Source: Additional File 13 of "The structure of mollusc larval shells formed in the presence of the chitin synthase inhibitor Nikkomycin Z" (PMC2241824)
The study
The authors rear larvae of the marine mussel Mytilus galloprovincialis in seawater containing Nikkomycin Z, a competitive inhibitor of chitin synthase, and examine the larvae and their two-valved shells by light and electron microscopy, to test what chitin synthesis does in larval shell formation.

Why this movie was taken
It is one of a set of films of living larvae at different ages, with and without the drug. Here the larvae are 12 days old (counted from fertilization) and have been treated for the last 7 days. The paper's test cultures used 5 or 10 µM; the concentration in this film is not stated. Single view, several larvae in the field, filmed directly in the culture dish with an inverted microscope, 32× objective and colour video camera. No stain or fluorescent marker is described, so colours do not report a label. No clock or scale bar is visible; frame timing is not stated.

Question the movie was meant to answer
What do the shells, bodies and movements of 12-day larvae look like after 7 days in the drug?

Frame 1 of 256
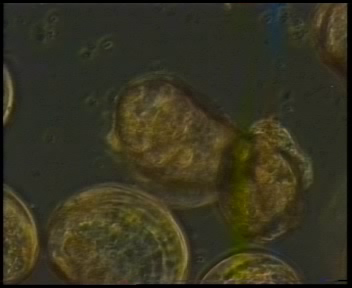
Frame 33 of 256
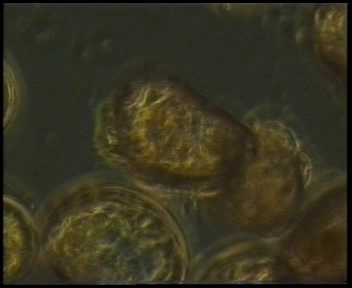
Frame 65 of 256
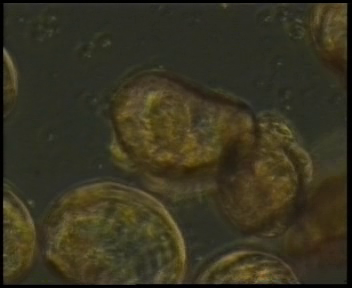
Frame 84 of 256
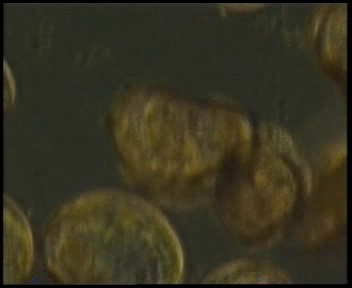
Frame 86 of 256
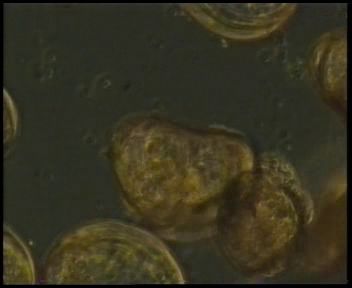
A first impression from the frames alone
Honeycomb-like lobes remain outside the shell for the whole film. Frames show the same granular, scalloped tissue outside a distinct dark edge through contact, transport, rolling and several dish shifts; by frames 212-256 it is two rounded lobes with no evident ciliary fringe or flicker above the body. Established knowledge: an extended velum is normal, but it bears long cilia. Inference: a velum that has lost cilia or has swollen, rounded-up cells, or herniated mantle that weak or detached retractors cannot draw in.

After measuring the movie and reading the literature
Small-shelled mussel larva cannot house its soft lobes
One drug-treated mussel larva keeps grainy soft lobes outside its shell in every clear view, with no long fringe of beating hairs, but the paper already reports larvae too big for their shells, and whether this one had lost its hairs or was dying was not tested.

A mussel veliger swims with a ciliated velum that it normally draws back between its valves (established knowledge). In this film one small larva carries granular, scalloped lobes beyond a sharp shell edge in every clear view, frames 1-183 and 211-256. It is cut off or blurred in frames 190-208, so continuity there is inferred. Two lobes were visible early, so the later two-lobed view is not shown to be swelling. No withdrawal was seen, but only one ray over frames 221-256 could be measured.

Cilia are the harder question. The larva lacks the long fringe of treated larvae in Additional File 14. Change just outside its lobes did not clearly exceed that at an inert shell rim in the same frames: 1.01 against 1.38 in frames 229-243, and 1.28 against 1.16 in frames 67-81. The same test finds an untreated ciliated velum easily, 6.75 against 1.55. This supports the first reader and overturns my own earlier hand-placed measurement. Yet a short, shape-changing spike stands between the lobes in frames 16-30 and 40-53, and faint streaks are seen later. Sparse, short or still cilia therefore remain possible.

The cause cannot be read from the film. No viability, muscle or stimulus test was made. Tissue outside the shell occurs in 2 of 3 other treated films opened. One untreated larva, in 1 of 2 untreated films, also extrudes ragged tissue, so failing health alone can expel tissue.

The paper covers the main point. This film's caption says some shells were too small to host the organism, Figure 4a shows a velum that cannot be fully retracted, and Figure 3 names 'half-naked' individuals among the malformations scored. For treatment from day 5, estimated day-12 survival was 8% at 5 uM and 5% at 10 uM. Protruding mantle is also a routine malformation class in mussel tests.

I favour an exposed velum on an undersized shell in a weakened animal, about 65%, with death and sloughing as sole cause about 25%. Retractor failure is untestable here. Ciliary loss is left as a weak possibility from one larva. The finding is ordinary and mostly in print.

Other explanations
1. Dying or dead larva with swollen or sloughing tissue as the sole cause: about 25%. For: heavy mortality; no late flicker; an untreated 8-day larva extrudes ragged tissue among ciliated neighbours. Against: smooth two-lobed outline and the shape-changing spike. Untested.
2. Failed retractor muscles or their attachments: about 5%. For: no withdrawal seen during contact or dish shifts. Against: no muscle visible, no controlled stimulus, and an undersized shell predicts the same.
3. Herniated mantle rather than velum: about 10%, overlapping the others. For: protruding mantle is a scored malformation in 48-h larvae. Against: two lobes at the velar side and an early spike.
4. Film artefact for the lobes: below 3%; they move with the larva through focus and position changes. For the missing cilia: focus, low resolution and compression could hide thin cilia, so absence is not proven.

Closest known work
PMC2241824 (source, opened, passages and Figures 1-4 and 11): same drug, species and film; soft body too large for the shell and velum not retractable. Left over: one larva whose lobes lack a long fringe.
PMC10579167 (opened, passages): protruding mantle scored as malformation in 48-h Mytilus galloprovincialis. Differs: age and toxicant; no cilia or motion in passages read.
PMC12689417 (opened, passages): same scoring rule with a bacterial challenge.
PMC4282732 (search listing only): velum retractor anatomy in a shipworm larva.
PMC6705186 (search listing only): oyster chitin synthase and shell formation under acidification.

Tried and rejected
My earlier reading that the lobe rim flickers about twice as much as the shelled side came from hand-placed bands; with an automatic edge and an inert shell rim it was not upheld, and is withdrawn. The automatic edge left too few pixels at the larva's own shelled side. A first version of that test failed because the black border was filled. Automatic lobe extent failed on most rays. The frames 247-256 value of 3.4 was discarded because its band included the lobe edge. Smooth-shell control in a check was unusable through focus change. Flicker of the untreated extruded tissue could not be measured, because a swimming larva crossed it. Swelling from one to two lobes was rejected, since two were present early. Literature searches gave no direct match on velar cilia loss; title and abstract searches are a weak null.

